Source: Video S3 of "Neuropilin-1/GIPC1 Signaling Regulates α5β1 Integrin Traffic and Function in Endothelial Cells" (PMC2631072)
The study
The authors ask how the transmembrane protein neuropilin-1 (Nrp1) relates to the fibronectin receptor α5β1 integrin, its movement in the cell and cell adhesion, using cultured endothelial cells and fibroblasts.

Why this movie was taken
It follows integrin labelled at one chosen place in a living cell. A mouse NIH 3T3 fibroblast was cotransfected with mouse Nrp1 tagged with Cherry (red) and the α5 integrin subunit tagged with photoactivatable GFP (green; the tag becomes fluorescent after 405-nm light). A pulse of 405-nm laser was aimed at a single point corresponding to Nrp1-Cherry-positive vesicles, and the cell was followed by two-channel time-lapse confocal microscopy. The target point is not marked in the two frames seen, and the exact frame of the pulse is not stated. Single merged panel; printed clock 0 to 79 s, 80 frames, so about 1 s apart. Scale not given.

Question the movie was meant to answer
After α5 integrin is photoactivated at Nrp1-containing vesicles, where is the green signal over time, and does it change at the vesicles or elsewhere in the cell?

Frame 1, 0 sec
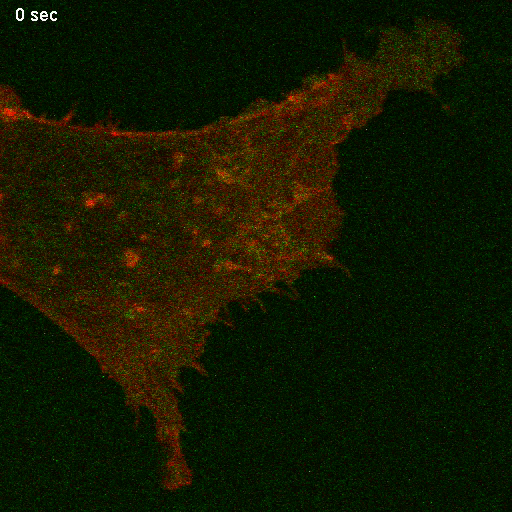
This NIH 3T3 fibroblast handles two transmembrane proteins that share the cell surface and the endosomal system. α5 integrin pairs with β1 to form the main fibronectin receptor, linking matrix to actin at adhesions. Nrp1 is a co-receptor for semaphorins and VEGF. In other work, α5β1 is continually endocytosed and recycled over minutes, which lets a cell dismantle and rebuild adhesions without making new receptor. The experiment lights up α5 at one Nrp1 vesicle site, so that the activated pool can be followed as it stays in vesicles, moves with them or appears elsewhere.

The cell is spread and polarised, with a broad body, two extended processes and fine spikes along its margins that are either filopodia or retraction fibres. Nrp1-Cherry lines the plasma membrane, especially the concave edge, and fills scattered cytoplasmic puncta of varied size, probably endosomes, single or clustered. The α5-paGFP signal is weak and grainy, slightly higher in the peripheral lamella and beside one vesicle cluster nearer the lower process, with no concentrated pool that stands out as activated. Most α5 is therefore probably still dark, and this faint signal, close to detector noise, may be background or slight prior activation. It serves as the baseline for judging any later accumulation.

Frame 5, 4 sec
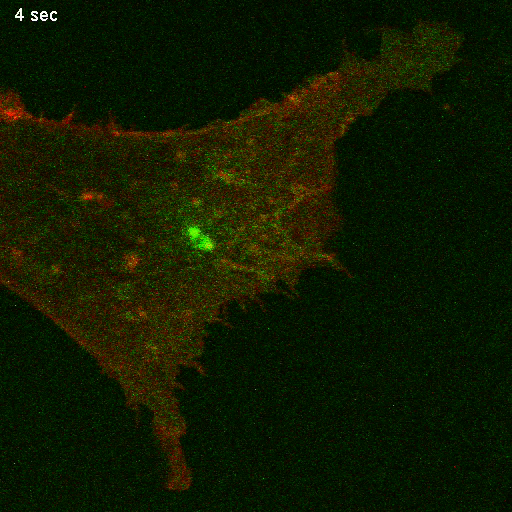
The pulse, which falls between 0 and 1 s, makes α5-paGFP fluorescent around two neighbouring Nrp1 vesicles in the cell body, and the activated α5 quickly separates into a mobile and a retained fraction. At 1 s α5 forms one broad patch with a dimmer centre, probably a gap between labelled membranes or brief bleaching at the beam focus. By 2 s the patch has lost about two fifths of its signal and resolved into two puncta within a fainter, wider haze; by 4 s the haze has thinned while the puncta hold their signal.

The puncta sit where the two Nrp1 vesicles lay at 0 s, and the lower one still shows both labels, so α5 and Nrp1 probably share these endosomes. Spread within about a second is too fast for vesicle recycling. The haze is more likely α5 diffusing in ER or plasma membrane caught in the beam's path, or freed tag: in a companion cell pulsed away from vesicles, the patch spreads in the same way and leaves no bright puncta.

α5 also faintly traces a curved ridge around a thin, rounded lobe of the concave edge between the two processes. Nrp1 already marks this ridge at 0 s, so it is an existing fold or dense membrane region and not a site newly supplied from the pulsed vesicles.

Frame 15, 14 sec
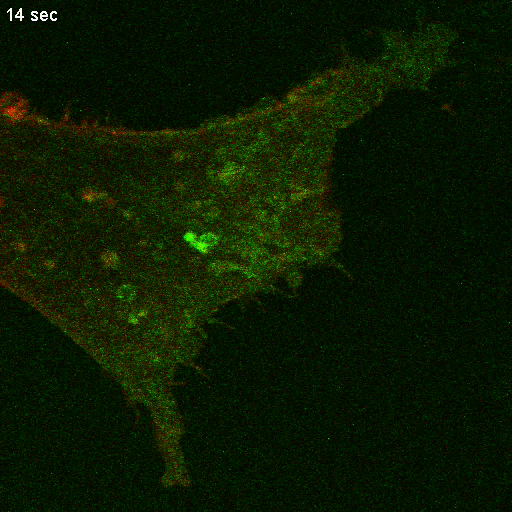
The activated α5 stays in the targeted endosomes, with little loss of signal since 2 s, while their membranes rearrange. The two puncta persist, and from about 9 s a ring of α5 with a dim lumen appears against them, clear by 14 s. This outlines the limiting membrane of a larger vesicle, so the pool is probably in endosomal membrane rather than soluble. The ring could have formed by fusion or tubule exchange, or by a labelled vesicle rotating into focus. A nearby Nrp1 vesicle moves toward the cell centre, mostly between 4 and 10 s, so these organelles are mobile.

α5 signal also rises gradually across the cell, in both processes, the lamella and distant vesicles, including rings toward the lower process that were already faint at 4 s. Ten seconds seems too short for endocytic traffic to reach all of these. Slow activation of dark α5-paGFP by the imaging laser is likely, with some diffusion of activated protein possible: a companion cell pulsed away from its vesicles brightens just as generally, untargeted rings included. Nrp1-Cherry fades nearly everywhere, to about half its starting level, most simply by bleaching, so the greater α5 predominance is not evidence that Nrp1 is leaving. The curved ridge at the concave edge carries both labels and brightens only in step with the lamella, so it does not show α5 gathering into an adhesion.

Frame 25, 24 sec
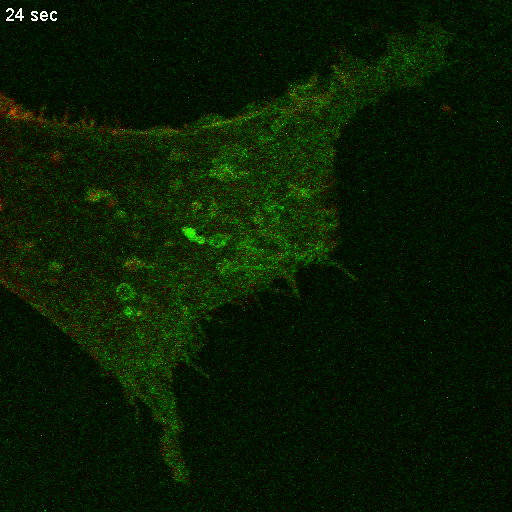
The activated α5 is still mostly held in the targeted endosomes, which are remodelling rather than emptying. The compact V of two puncta and a ring opens into a chain by 19–20 s. At 24 s a bright α5 body is joined through a smaller bead to the ring, which has moved slightly toward the cell margin. This looks like endosomes pulled along a tether or tubule, probably by microtubule motors, though simple contact between vesicles is possible. No carrier is seen leaving. The Nrp1-positive vesicle that moved toward the cell centre earlier now reverses: from about 18 s it runs back toward the spiny margin and is drawn out to roughly twice as long as wide by 22–24 s. Reversal with stretching fits opposing motors on the same organelle. Another Nrp1 vesicle enters the field from the cell-centre side at about 19 s and moves outward.

α5 also becomes clearer in streaks behind the spiny front margin and on untargeted vesicle rings near the lower process. The streaks could be early adhesions or membrane folds. Because distant rings brighten as well, continued activation by the imaging light still explains this better than delivery from the pulsed vesicles.

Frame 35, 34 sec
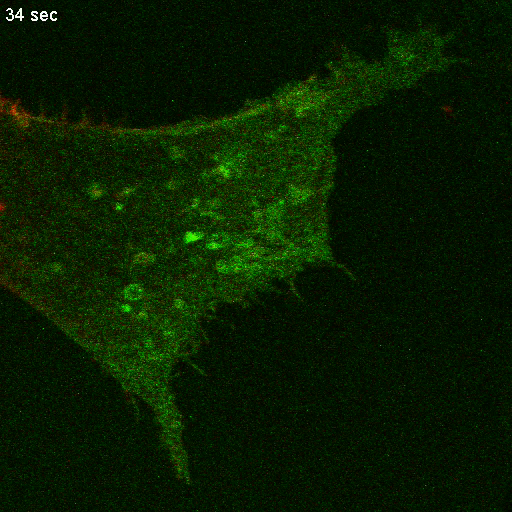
The pulsed endosomes pack together, and most of their activated α5 stays put. The bead draws back against the bright body, and by 31–32 s the two form one compact mass, by fusion or close packing. At 27 s a small α5 punctum appears near the bead, already separated from it by a clear gap. It moves toward the spiny margin, and between 32 and 34 s it reaches the ring or overlaps it. This is the first candidate carrier, but no budding or connecting tubule is seen, so an unpulsed vesicle coming into focus explains it equally well. It cannot be counted as export from the pulsed pool.

α5 streaks behind the spiny margin sharpen modestly, without visible delivery from the punctum, so imaging-light activation remains likely. They could be adhesions or membrane folds. The thin, rounded lobe of the concave edge withdraws between about 20 and 32 s, and the curved ridge that bordered it stays behind near the new edge. This side is therefore retracting locally; the spiny margin, which also drew back in the first seconds, is now nearly still.

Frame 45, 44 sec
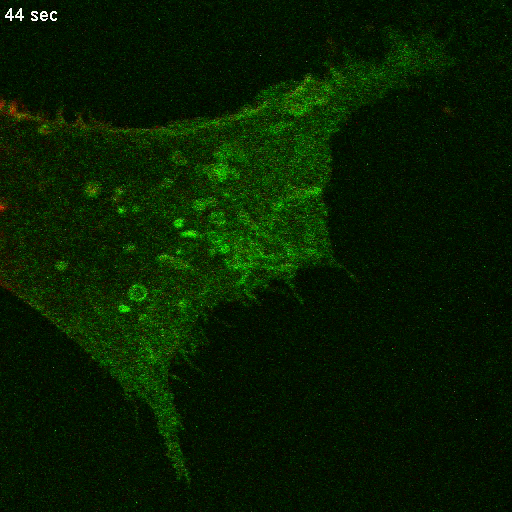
The pulsed endosomal pool now divides, so part of the activated α5 moves away while still held in vesicle membrane. The compact mass resolves into two bodies by 36 s. At 37 s the one nearer the spiny margin trails a thin α5 strand toward the neighbouring ring cluster, a possible tubule but too brief to show transfer. From 39 s the other body separates and steps away, rounded and at times ring-like, leaving its partner as a short rod. This could be fission or separation of touching endosomes, and it makes my earlier fusion reading less likely than close packing. An untargeted vesicle carrying Nrp1 and α5 shifts toward the spiny margin and stretches, as expected of motor-pulled membrane.

The outer arm of the curved ridge straightens into an oblique streak that reaches the concave edge by 44 s. It carries both labels: its α5 stays about twice that of the plain lamella, as in the first seconds, while its Nrp1 stands out slightly more. α5 is therefore not visibly gathering there; imaging light activating α5 already in place is enough. The streak could be a membrane fold drawn tight as the edge withdrew, or an adhesion aligned with traction. No pulsed vesicle is seen to supply it.

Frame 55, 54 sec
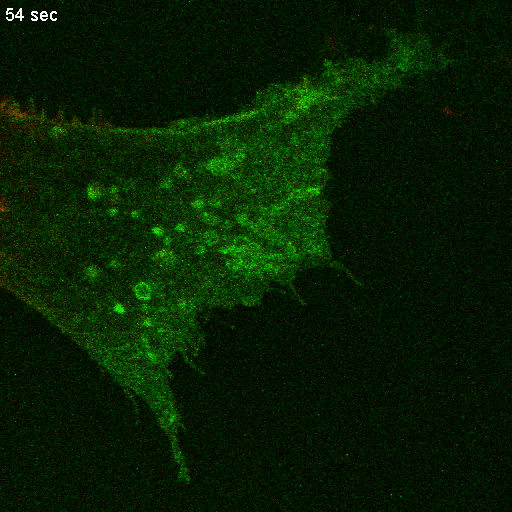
The activated α5 keeps dispersing as endosomal membrane, and now moves inward. The rod-shaped pulsed endosome closes on its rounded partner by 46 s, swings past it by 47 s and spans the gap to the stretched Nrp1/α5 vesicle. By 49 s it has turned, and by 54 s it is a bright punctum with a fainter bead, on the cell-centre side of its partner. Such fast reorientation fits competing microtubule motors or a track switch, and the bead may mark fission. The stretched vesicle rounds up from about 49 s, as if tension were released. Their contact could allow α5 transfer, but none is shown.

The spiny margin advances modestly, with thin membrane filling between some of the spikes from about 47 s, so local retraction has given way to protrusion there. α5 lies in a broad, streaky patch behind it; the streaks keep the places they held at 35–44 s, so they are not travelling ruffles, though no pulsed carrier arrives either. The oblique streak also stays in place with both labels, which fits either an adhesion or a fixed fold.

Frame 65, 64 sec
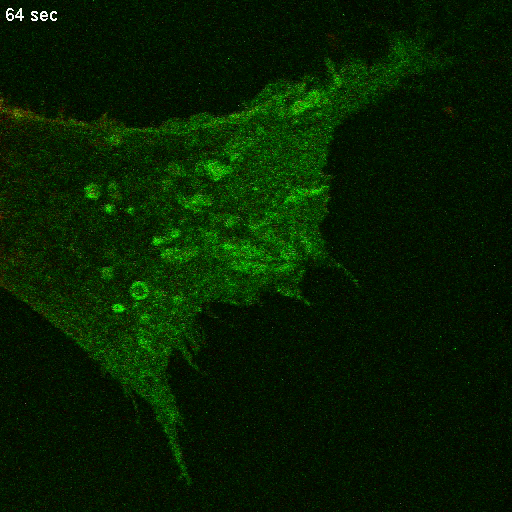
The pulsed endosomes come back together, so their earlier separation did not commit the activated α5 to leaving. The bright punctum and its partner stay apart until about 60 s, then align into a dumbbell by 61–62 s and remain joined at 64 s. Repeated joining and parting fits transient tethering by motors on shared tracks, although brief fusion and fission cannot be excluded. The neighbouring Nrp1/α5 vesicle stretches again toward the spiny margin. The α5 ring near the lower process barely moves, perhaps because it is less engaged by motors.

Behind the spiny margin, the roughly parallel α5 streaks stand out more strongly, in the same places they have held since about 35 s. Nrp1 follows the same lines faintly, and the oblique streak persists to the concave edge with both labels. Fixed position and alignment allow an adhesion reading, with α5β1 along actin bundles, but shared labels mean that fixed membrane folds would look the same without an adhesion marker. No pulsed endosome is seen reaching these streaks, so α5 already at the surface and activated by the imaging light could supply them.

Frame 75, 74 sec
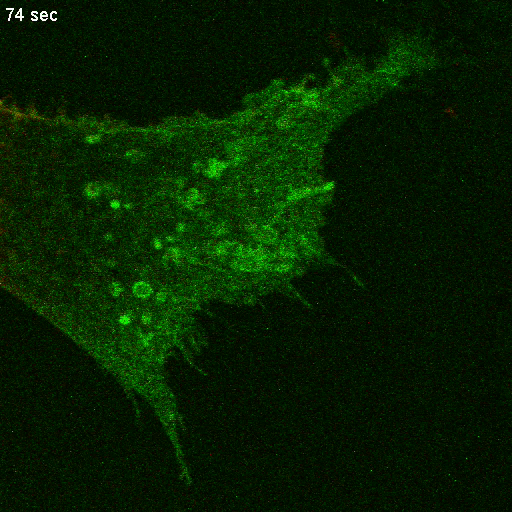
The pulsed endosomes part again, so the activated α5 keeps cycling between contact and separation while staying in vesicle membrane. The dumbbell opens by 66 s. One body steps away from the cell centre as a small round punctum, while the other stays beside the Nrp1/α5 vesicle, which shortens and rounds up against it by 67–69 s. Repeated stretch and recoil of that vesicle fits intermittent motor pulling. Untargeted vesicles move too: a bright α5 punctum near the lower process shifts outward after 69 s, while the large ring beside it stays nearly still.

From about 65 s the oblique streak gains a bright tip, strong in both Nrp1 and α5, that reaches beyond the concave edge. The tip moves slightly outward while the edge on both sides draws back, so withdrawal around a fixed anchor is not the whole explanation. A small protrusion, such as a filopodium or a folded spike, fits at least as well as an adhesion, and Nrp1 enrichment suggests dense or folded membrane. The parallel streaks behind the spiny margin lose some contrast after about 70 s but keep their positions, so they remain fixed adhesions or folds rather than moving ruffles. No pulsed endosome is seen reaching either site.

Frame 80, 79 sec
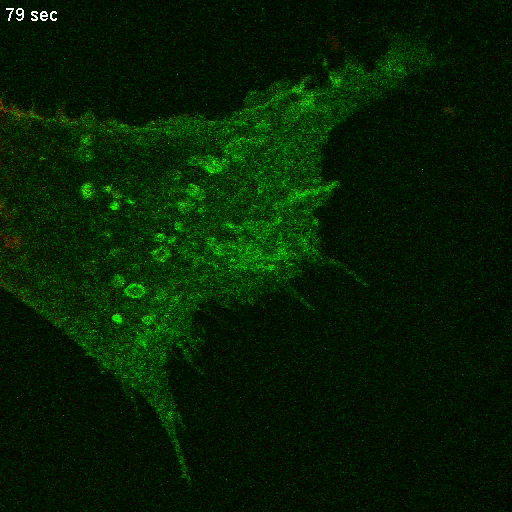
The pulsed endosomes end the recording apart, and their α5 is still held in vesicle membrane. The body beside the Nrp1/α5 vesicle shifts slightly and broadens toward a small ring, its partner barely moves, and between them a third small α5 punctum becomes clear by 75–76 s, by fission or by coming into focus. The Nrp1/α5 vesicle drops back toward the cell centre and reopens as a ring by 77 s, fitting release from a motor pull. Near the long concave edge, an untargeted α5 vesicle runs toward the cell centre from 74 to 77 s and then slows to a stop beside another, probably a microtubule run ending in a pause. The large ring flattens into an oval, so its membrane is deformable.

A Nrp1-rich, α5-poor structure appears at the cell-centre border of the field from 75 s. If it came from outside the scanned area, its stronger Cherry supports bleaching elsewhere.

The oblique streak persists with its projecting tip, carrying Nrp1 as well as α5, so adhesion, fold and spike remain open. Over 79 s no pulsed vesicle visibly delivers α5 there; recycling, which takes minutes in other work, may need longer.

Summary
In other work, α5β1 integrin cycles between the surface, where it binds fibronectin, and endosomes, and Nrp1 travels with it (PMC11126613); here α5 was lit at Nrp1-containing vesicles in a fibroblast. At 0 s α5 is nearly dark while Nrp1 marks the plasma membrane and puncta. By 1 s α5 forms a patch at the target, and by 2–4 s it resolves into two puncta as a surrounding haze thins. From 9–14 s a ring shows that α5 lies in endosomal membrane. These endosomes form a chain (19–24 s), pack together (31–32 s), separate (36–44 s), rejoin (61–64 s) and part again (66–79 s), probably through motor pulling and tethering. A small α5 punctum moves toward the spiny margin at 32–34 s, but it was already detached when first seen. Meanwhile α5 rises nearly threefold across the cell and in untargeted vesicles, most likely because the imaging light activates it. A ridge at the concave edge, marked by Nrp1 from 0 s and by α5 from 1 s, straightens into an oblique streak by 44 s and gains a projecting tip from about 65 s.

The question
Partly answered. The 1–4 s frames show activated α5 at the Nrp1 vesicles, and those at 14, 24, 44, 64 and 79 s show bright α5 staying in endosomes that move and divide around the target. α5 therefore shares, or at least touches, a mobile Nrp1 compartment. In a companion cell pulsed away from vesicles, the patch spreads and nearly fades by about 20 s without leaving bright puncta, so retention here depends on hitting vesicles. By 79 s the pulsed bodies are dimmer, through mixing, bleaching, focal drift or export. α5 also increases at distant vesicles, both processes and marginal streaks, but no pulsed vesicle is seen delivering it. The companion cell shows a similar general rise, untargeted vesicles included, so vesicle photoactivation is not needed for it. The oblique streak keeps about the same α5 relative to the lamella throughout. The movie therefore does not establish recycling to adhesions, or that Nrp1 drives it; that needs an unpulsed control, an adhesion marker, longer recording and Nrp1-deficient cells.

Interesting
1. The large α5 ring near the lower process shows very little Nrp1 even at 1–3 s, before much Cherry has faded, when a nearby Nrp1 vesicle is bright. It may be a separate α5 compartment or a macropinosome, so α5 is not confined to Nrp1-rich vesicles. Fairly sure of the difference, less of the identity. Test with Rab5, Rab7 and Rab11 markers, dextran uptake and a more photostable Nrp1 tag.

2. A spot in the Nrp1 channel near the end of a spike below the upper process stays in place to 79 s and keeps most of its brightness, while Nrp1 signal in the cell falls to about a seventh. Its α5 signal does not rise either. It is therefore more likely stable autofluorescent debris than Nrp1 membrane left on the substrate. Moderately sure. Test with an untransfected dish, a membrane dye and spectral imaging.

3. The tip of the oblique streak moves slightly outward in the last 25 s while the edge on both sides withdraws, and it is rich in Nrp1 as well as α5; the distal lower process narrows to about a third of its width with little change in length. The streak may be a spike or fold, or an adhesion resisting retraction; the process may be held at its tip. Low to moderate confidence in either adhesion reading. Test with paxillin and actin markers, traction microscopy and fibronectin-blocking antibody.

